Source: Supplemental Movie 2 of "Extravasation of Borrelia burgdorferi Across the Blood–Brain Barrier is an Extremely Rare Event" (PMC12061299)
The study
The authors line a 150 µm wide channel in a type I collagen gel with human stem cell-derived endothelial cells, either non-tissue-specific (iEC) or brain-specific (iBMEC), perfuse the Lyme disease bacterium B. burgdorferi (Bb) through it, and film how the bacteria interact with the vessel.

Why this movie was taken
It is part of the basic description of Bb perfusion in an iEC vessel with no added treatment. Focus is at the polar plane (top or bottom wall of the vessel, not its mid-plane); a companion movie shows the same vessel at the equatorial plane. Magenta: endothelial cells stained with CellTracker deep red. Green: Bb expressing GFP (strain B31-A3), perfused at 5 million per mL and 1 dyne/cm² wall shear stress. The iECs also carry GFP-tagged ZO-1, a junction protein. Single panel; printed labels mark lumen and ECM (surrounding collagen matrix); flow is left to right. The printed clock runs from 0 to 40 min over 81 frames, about 30 s apart. Scale bar 100 µm.

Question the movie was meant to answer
How do bacteria carried by flow behave at the endothelial wall over time?

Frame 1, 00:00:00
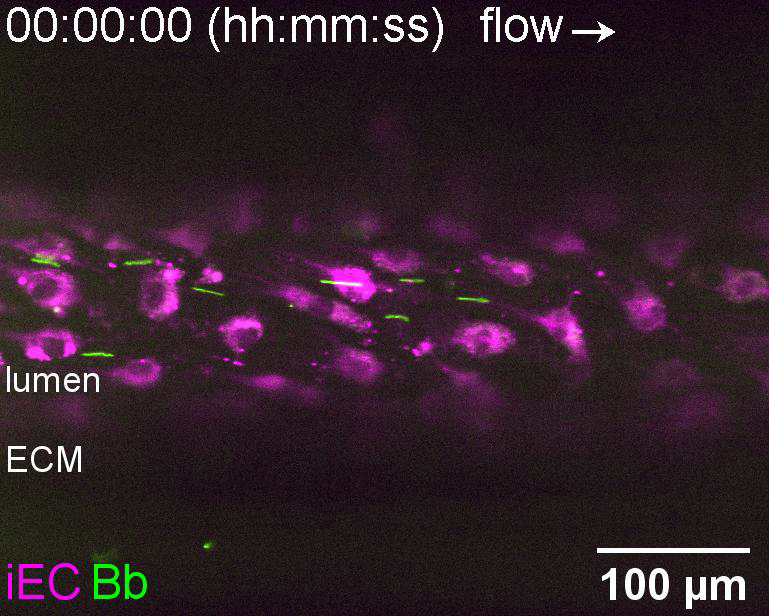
This is a model blood vessel: a single layer of stem cell-derived endothelial cells lines a channel in collagen and separates flowing medium from matrix. The cells normally seal their borders with junction proteins such as ZO-1 and carry the drag of flow on their luminal face. CellTracker is brightest in the thick cytoplasm around the nuclei, which appear as darker centres. The thin cell margins are barely visible and no ZO-1 network stands out, so this frame cannot show whether the junctions are sealed.

*Borrelia burgdorferi* is a long, thin spirochete that swims with internal flagella. In mouse vessels its brief tethering and dragging contacts need the adhesin BBK32 and host fibronectin, while stationary adhesion works differently [PMC2542414]. The experiment asks whether bacteria arriving by flow pass by, tether, move along the wall or cross it.

At time zero, nine spirochetes already lie at the endothelial surface, over cell bodies and between them, mostly aligned with flow. Some have a slightly wavy outline, suggesting they are slow or held. The straightest and longest, over 20 µm, may be partly smeared by motion, since near-wall flow is fast. One frame cannot separate attachment from transit. A GFP object about 80 µm beyond the expected side wall may be a bacterium already in the matrix, but none is seen crossing.

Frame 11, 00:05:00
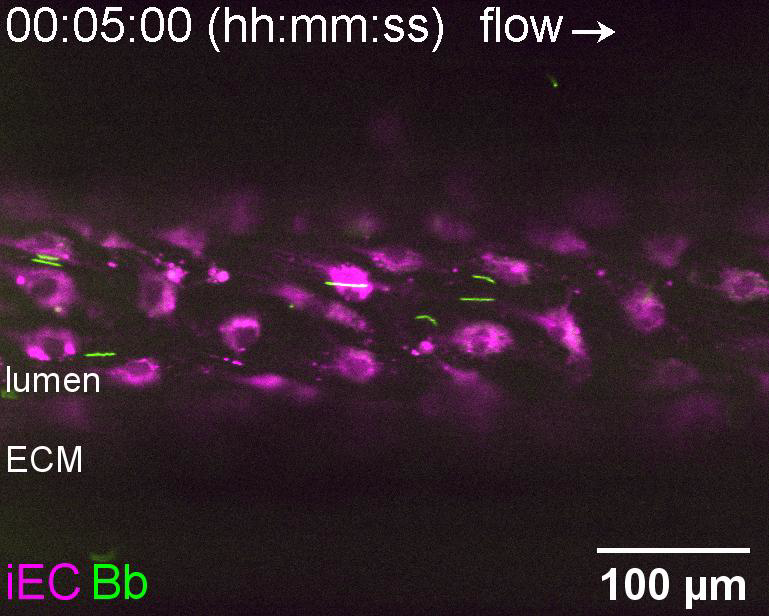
Some spirochetes are firmly attached to the endothelium, while others hold on briefly and let go. At 1 dyne/cm², fluid 1 µm from the wall should move at roughly 100 µm/s, so a free bacterium would leave the field between frames. Yet the upstream pair, the one beside the lower upstream cell, the one on the bright cell and a long one farther downstream stay within a few micrometres for five minutes. Their long, straight outlines are therefore attached bodies rather than motion smears. Alignment with flow probably reflects drag on tethered bodies.

Two others hold for 3 to 3.5 min, then disappear; just before, one slips about 20 µm downstream and the other about 8 µm, as if their bonds were giving way. Two more are found, within the first 30 s, about 16 and 44 µm downstream of places where spirochetes lay at time zero, so they have probably resettled. The nearer one later bends, suggesting partial tethering or motility; the farther one stays as a shorter neighbour of the long downstream bacterium. Oblique bacteria appear only briefly. The wall falls from nine spirochetes to seven, so some attachments are reversible and it gains none overall.

The endothelial cells barely change. A small GFP object stays in place in the matrix from 3.5 min, but no crossing is seen.

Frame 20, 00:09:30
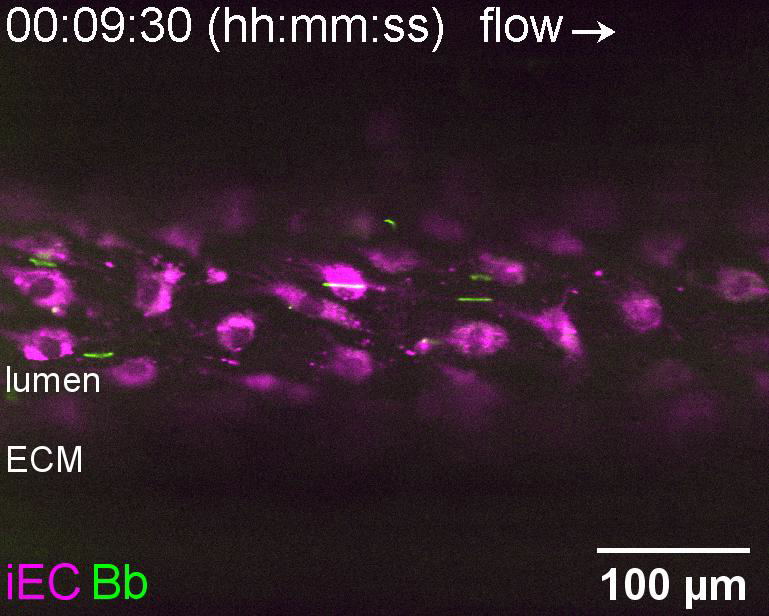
The tightly held spirochetes stay put, while a more mobile one shows that position is not set by flow alone. The bacterium on the bright endothelial cell, the one beside the lower upstream cell, the upstream pair and the two downstream ones keep their places. Most of these bonds have therefore lasted over nine minutes under shear. The endothelial cells, by contrast, have begun to shift a few micrometres upstream.

The bent spirochete holds until 7 min and is gone from that spot by 7.5 min. At 9 min a hazy GFP streak appears about 13 µm to its side, beside the upstream process of a downstream cell. It may be the same bacterium or a new one.

At 6.5 min a wavy spirochete appears lying across the flow. Within 30 s it, or possibly another, is about 16 µm away, upstream and toward the vessel's side, where it curls and remains. Drag would not carry it upstream, so it is probably swimming, perhaps sheltered from flow. It is sharp beside blurred wall cells, so it could lie in the matrix, but no crossing is seen.

In the matrix, the small GFP object about 70 µm beyond the expected wall stays fixed until 7.5 min, then vanishes. Others come and go, probably spirochetes whose entry route is unknown.

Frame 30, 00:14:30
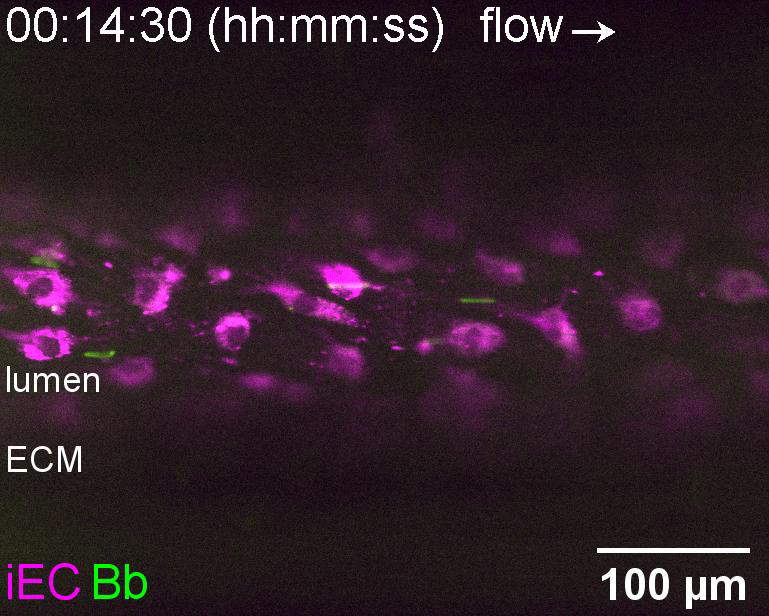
The spirochetes show two kinds of behaviour: bacteria on the luminal wall stay anchored or let go, while others move freely where flow seems not to reach them. The curled bacterium straightens into a wavy form and shifts about 25 µm upstream by 10.5 min, then another few micrometres as it coils up; it is gone by 11.5 min. If it is one cell, drag cannot explain this, so flagella probably drive it. It is sharp beside wall cells that curve out of focus, which now favours the matrix over a sheltered spot in the lumen. I still see no crossing.

An S-shaped spirochete at the opposite margin and small GFP objects deeper in the matrix appear briefly, consistent with motile bacteria passing through the focal plane.

On the wall, the shorter downstream bacterium disappears between 12 and 12.5 min, so even an attachment of nearly 12 minutes can end. Its longer neighbour, the one on the bright cell, the one beside the lower upstream cell and at least one upstream remain, though dimmer, probably from focus drift. The streak beside the downstream cell has also stayed since 9 min, so it is a new attachment.

The endothelial cells have now moved about 3 to 9 µm upstream since the start, while the attached bacteria have not followed. The cells are probably migrating against flow, and no retraction is visible.

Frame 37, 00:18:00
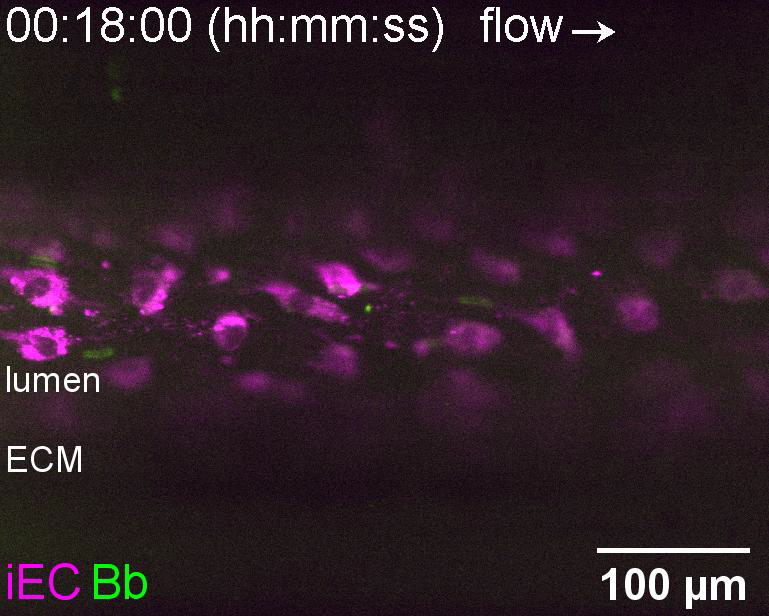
The firmly attached spirochetes keep resisting flow, while most new contacts are short-lived. At least one of the upstream pair, the bacterium beside the lower upstream cell, the long downstream one and the one on the bright cell hold their places, so some bonds have survived 18 minutes of shear. All broaden and dim together, so focus drift is likelier than detachment. The streak beside the downstream cell's process, first seen at 9 min, also persists faintly, so the wall has kept at least one newcomer. The bright cell itself has slid several micrometres upstream while its bacterium has stayed, so that bacterium's anchor may not be on the moving cell body.

Other spirochetes visit briefly. One lies obliquely across the flow beside the farthest downstream cell at 15 min and is gone 30 s later. A sharp, wavy one appears among the upstream cells at 16 min, then is lost. A compact GFP spot beside the bright cell at 18 min could be a spirochete seen end-on or coiled; being sharper than the attached bacteria, it probably lies at another depth.

GFP objects again appear briefly in the matrix, one roughly 65 µm beyond the vessel's expected side wall. That supports bacteria outside the lumen, but no crossing is seen.

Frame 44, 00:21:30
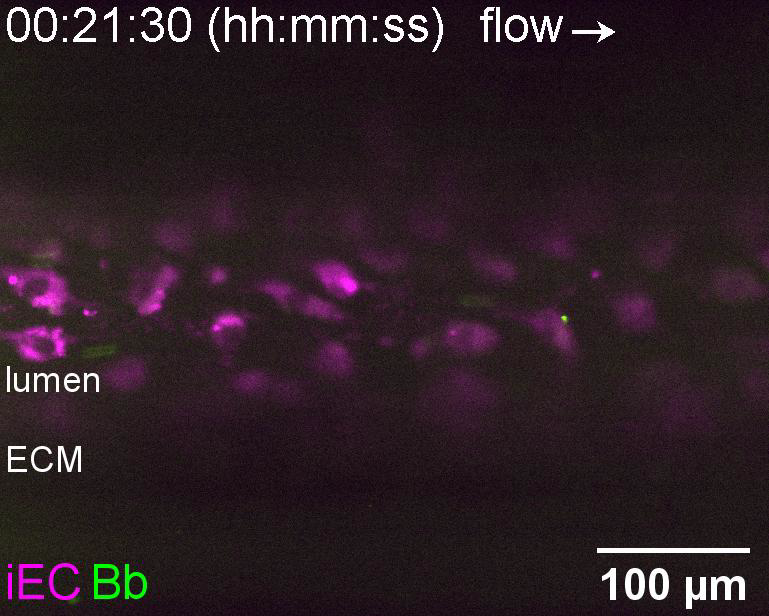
A long-held attachment ends: the spirochete on the bright cell, present at 18 min, is gone by 18.5 min. Others equally out of focus remain visible, so this is a real loss after at least 18 minutes of shear, probably detachment, though passage out of the focal plane cannot be excluded. At least one upstream spirochete, the one beside the lower upstream cell and the long downstream one persist past 21 min. The lower upstream one now lies about 10° off the flow line, so drag alone does not set its angle.

The bacteria outside the lumen are now clearly spirochetes. At 18.5 min one lies about 30 to 35 µm beyond the expected side wall, sharp enough to show its wave-shaped body, roughly 20 µm long and across the flow direction. This identifies at least one matrix object as *B. burgdorferi*. By 19 min it has left that spot and two others appear nearby, too far apart in time to track, but probably moving by flagella.

Another, oblique beside out-of-focus wall cells, is replaced within 30 s by one about 43 µm upstream. If they are the same cell, that is about 1.4 µm/s, plausible for swimming but not for drift with flow. How any of them got out is still unseen.

Endothelium and attached bacteria soften together, suggesting further focus drift. A new compact GFP spot over a downstream cell may be a coiled or end-on spirochete.

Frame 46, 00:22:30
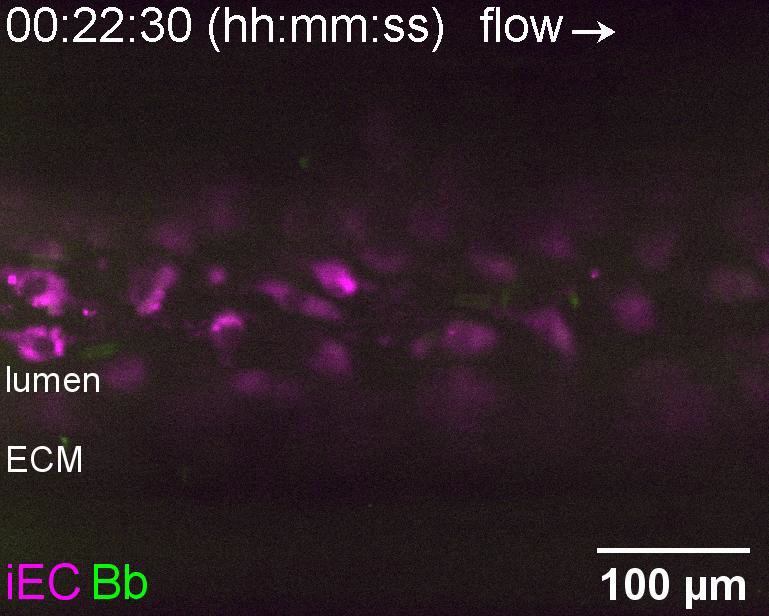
Spirochetes on both sides of the vessel keep moving through the focal plane, while the anchored ones stay under shear. At 22 min four GFP-expressing bacteria lie about 5 to 70 µm beyond the expected side walls, and an S-shaped one lies near a margin. Some are curved or hooked, as flexing spirochetes would be. Within 30 s all have left those spots and others appear elsewhere, probably by swimming through collagen and in and out of focus. One crowded frame does not establish a rising number, and no crossing is seen.

The compact spot over the downstream cell is replaced by a short, elongated object about 13 µm away, mostly across the flow, which then stays nearly still for 30 s. If it is the same object, a spirochete tilting out of an end-on view fits better than debris. Another short one appears crosswise beside the long attached bacterium.

The upstream, lower upstream and long downstream spirochetes remain attached, though blurred. The endothelium shows no visible retraction.

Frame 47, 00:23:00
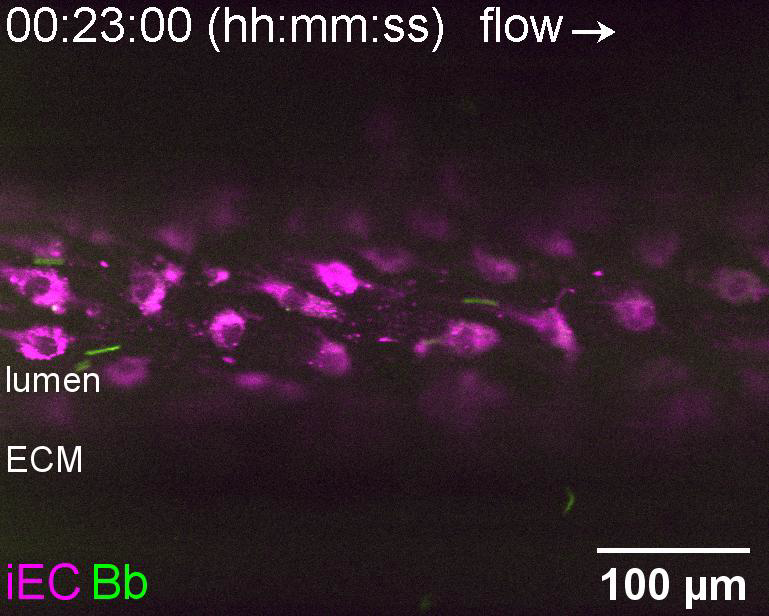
The long-lived attachments have survived 23 minutes of shear. The endothelium and attached spirochetes sharpen together within 30 s, almost certainly a refocus, which shows that the earlier dimming of the surviving bacteria came mainly from focus drift rather than bleaching or detachment. The bacterium beside the lower upstream cell and the long downstream one, each about 22 µm long, are straight. The downstream one lies along the flow as drag would set it, but the lower upstream one is tilted by more than 10°, perhaps because it is held at more than one point. A single upstream spirochete of the original pair remains. The site on the bright cell is empty even in focus, confirming that its bacterium has gone. The streak beside the downstream cell's process is still there, 14 minutes after it appeared.

A short GFP object beside the lower upstream bacterium is a newcomer: nothing lay there at 16 min, when its neighbour was still clear. The two short visitors farther downstream are gone, or now out of focus.

In the matrix, a curved spirochete lies roughly 50 µm beyond the expected side wall, again without a visible crossing.

The endothelial cells now lie about 4 to 18 µm upstream of where they began, yet fine CellTracker-positive processes and puncta still span the spaces between them and no retraction shows.

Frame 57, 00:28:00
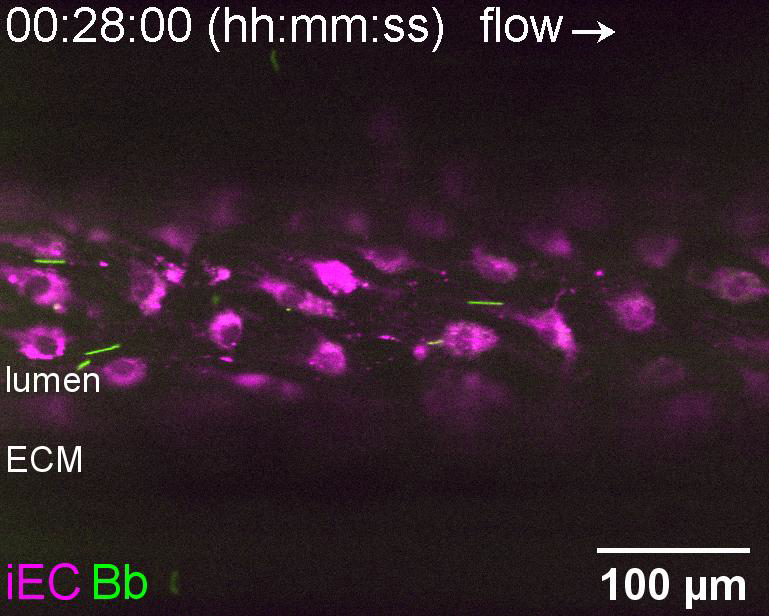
The anchored spirochetes remain under shear, although one attachment now seems to yield. The upstream bacterium and the long one beside the lower upstream cell stay in place at 28 min. The short one next to the latter also holds for all five minutes, so it is attached rather than a brief visitor. The long downstream bacterium ends about 3 to 4 µm farther downstream, while nearby endothelial cells hardly move. It is probably slipping or swapping bonds under drag, though refocusing may exaggerate the change. The GFP streak along a downstream cell's process, present since 9 min, sharpens into a short rod, so it is very probably another attached bacterium, now held for 19 minutes.

In the matrix, a spirochete about 90 to 105 µm beyond the expected side wall reappears within about 10 µm from 26.5 to 28 min. If it is one cell, it is probably shuttling or trapped: in a similar collagen model *Borrelia* swims back and forth, and most of its pauses last under 2 s [PMC9762293]. Another lies roughly 80 µm beyond the opposite wall. No crossing or endothelial retraction is visible.

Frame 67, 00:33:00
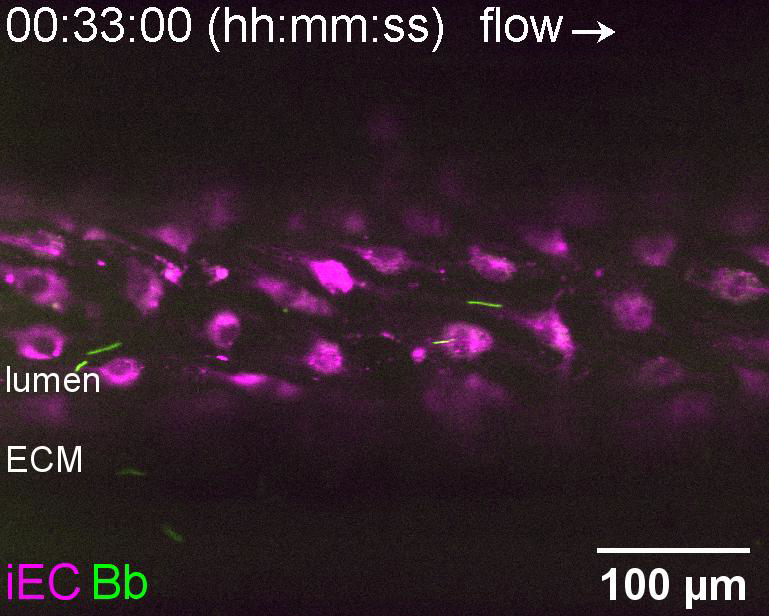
A long-lived attachment has failed: the remaining upstream spirochete, anchored at 28 min, is gone by 28.5 min and does not return. The neighbouring endothelial cells and attached bacteria stay sharp, so it probably detached abruptly once its bonds were lost, though crossing out of focus cannot be excluded. No endothelial gap appears at the site.

The long spirochete and its short neighbour beside the lower upstream cell hold throughout. The long downstream one also stays, tilting slightly without slipping further, so its earlier yielding did not lead to release. The short bacterium on the downstream cell now lies about 5 µm farther downstream and reaches over the cell body. It is perhaps creeping under drag, and the cell edging upstream adds a little to the overlap.

Outside the lumen, a hooked spirochete appears beside out-of-focus wall cells at 29.5 min, then leaves. Another GFP object recurs within about 15 µm, roughly 70 to 85 µm beyond the expected wall, from 30.5 to 33 min, and reverses its tilt within the last 30 s. If it is one cell, it is turning in place or moving back and forth in collagen rather than lying still. How these bacteria got out remains unseen.

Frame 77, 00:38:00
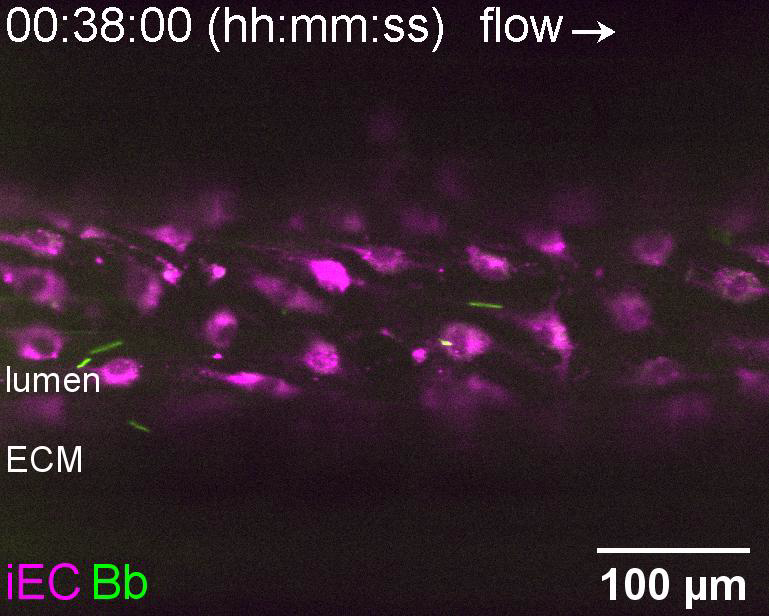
The most stable attachments have now held for about 38 minutes under shear. The long downstream spirochete lies along the flow, while the one beside the lower upstream cell keeps its place at nearly 20° to it; the short neighbour has held for at least 15 minutes. Only these three and the bacterium on the downstream cell remain clearly attached, so the wall has lost more than it has kept.

The spirochete on the downstream cell behaves differently: it bends by 37 min and then appears as a brighter, compact rod about half its former length. It is probably curling or tilting out of the focal plane while one part stays bound. A GFP object appears crosswise near a far downstream cell at 35 to 35.5 min and is gone by 36 min.

From 33.5 min faint GFP streaks, roughly 60 to 170 µm long, run along the flow in many frames. These are most likely free bacteria smeared during exposure, showing how fast unattached cells pass.

In the matrix, the GFP object 60 to 75 µm beyond the expected wall recurs within about 20 µm until 35.5 min and keeps the same place and tilt from 33.5 to 35 min, suggesting an extended pause if it is one cell. At 38 min a spirochete lies obliquely near the projected side wall. It is sharp beside blurred endothelium, so it is probably in the matrix, but no crossing is seen.

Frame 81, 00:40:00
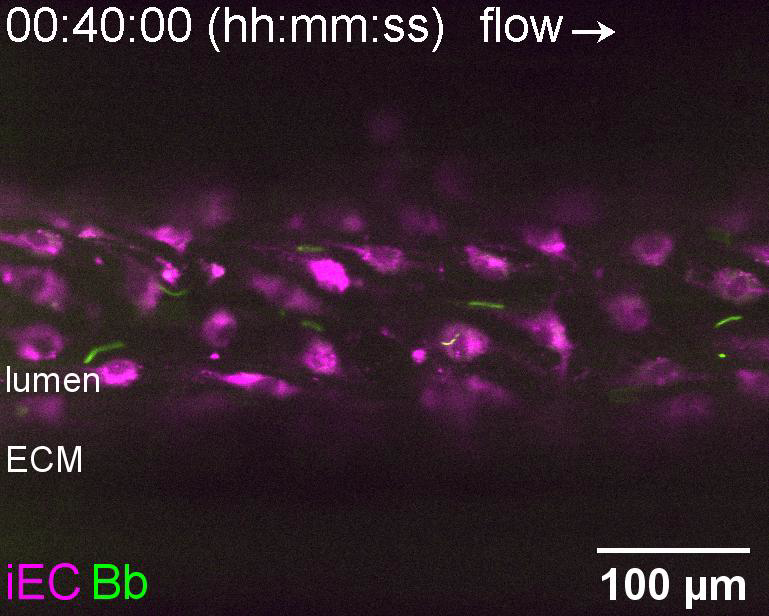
The vessel ends with durable anchoring and fresh bacteria at the wall. The long spirochete beside the lower upstream cell and the long downstream one have held for 40 minutes. The short neighbour now meets the long one's upstream end, through contact or overlap.

At 39.5 min the streaks of free bacteria are at their brightest, about 80 to 130 µm long. A sharp spirochete appears among the upstream cells in the same frame and stays within a few micrometres for 30 s while bending, so it has probably tethered. At 40 min the long streaks are gone and several short or bent bacteria appear across the wall. They may have settled, but flow may also be slowing, since in the companion equatorial movie free bacteria shrink from long streaks to short blurs in its last minutes. One frame cannot show whether they will hold, and a focal plane nearer the lumen could also reveal some.

The bacterium on the downstream cell unfolds from a compact rod into a bent shape, supporting flexing while partly bound.

The matrix spirochete near the side wall is gone by 38.5 min, and another appears briefly deeper. The endothelial cells now lie about 4 to 24 µm upstream of their starting places, while the two long bacteria have not followed them. The route out remains unseen.

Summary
The endothelium lines the channel, and perfused *B. burgdorferi* reach its wall under shear. Nine spirochetes lie there at 0 min, mostly aligned with flow. Two slip and let go by 4 min, and others detach much later: a shorter downstream one at 12–12.5 min, the one on the bright cell at 18–18.5 min and an upstream one at 28–28.5 min. Two long ones stay to 40 min. Only two newcomers clearly last, one beside a downstream cell's process from 9 min and a short one near the lower upstream cell from 23 min, so about four remain by 38 min. From 33.5 min streaks mark fast free bacteria. Several more spirochetes are visible at 40 min, when flow may be slowing and the focal plane has shifted.

Motile spirochetes also appear in the matrix, most clearly at 18.5, 22, 26.5–28 and 30.5–35.5 min, but no crossing is seen.

The endothelial cells shift upstream throughout, mostly 6–16 µm by 40 min, while the long-held bacteria and some puncta do not, so stage drift is unlikely. The layer shows no obvious retraction, but its junctions cannot be judged.

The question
The movie answers partly. Bacteria at the wall follow several courses: fast passage (streaks from 33.5 min), contacts lasting seconds to minutes (0–5, 15–16 min), and attachment for tens of minutes (the long pair at 0, 14.5, 28 and 40 min). Held bacteria can tilt, bend, slip a few micrometres or disappear abruptly, probably by release. Attachment is therefore reversible and uneven, with a net loss rather than accumulation before the end. This resembles mouse vessels, where brief tethering and dragging are distinct from rare stationary adhesion [PMC2542414].

The 30 s interval misses most passing cells and fast dragging, so the fraction that attaches is unknown. Focus drift, worst at 22.5 min, makes counts unreliable. One focal plane cannot show which side of the endothelium a bacterium occupies or how it exits.

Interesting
1. Endothelial cell bodies move upstream while long-held spirochetes do not follow (compare 0, 28 and 40 min). The companion equatorial movie shows most cells on both side walls shifting too. The cells are probably migrating against flow, as endothelial cells do elsewhere [PMC4798962], with bacteria bound to matrix or stationary cell margins, or lying beneath the cells. I am fairly sure of the relative movement, unsure of the anchor. Test: z-stacks with membrane, fibronectin and collagen labels.

2. A GFP object lies in the matrix at 0 min, about 80 µm beyond the expected wall, and definite spirochetes appear later. More are in focus per frame after 30 min than before, but focus changes could cause that. Exit may have begun before filming, or bacteria may have entered by a leak or during loading. Presence is certain, route unknown. Test: image from first perfusion with a dextran tracer, comparing non-motile mutants.

3. One spirochete arrives beside a downstream cell at 9 min, then creeps downstream, compacts and unfolds over the cell (28–40 min). Partial tethering could let motility help it find new bonds, or it could be entering or passing under the cell. Moderate confidence in the movement, low in its meaning. Test: fast 3D imaging of motility and adhesin mutants across shear levels.

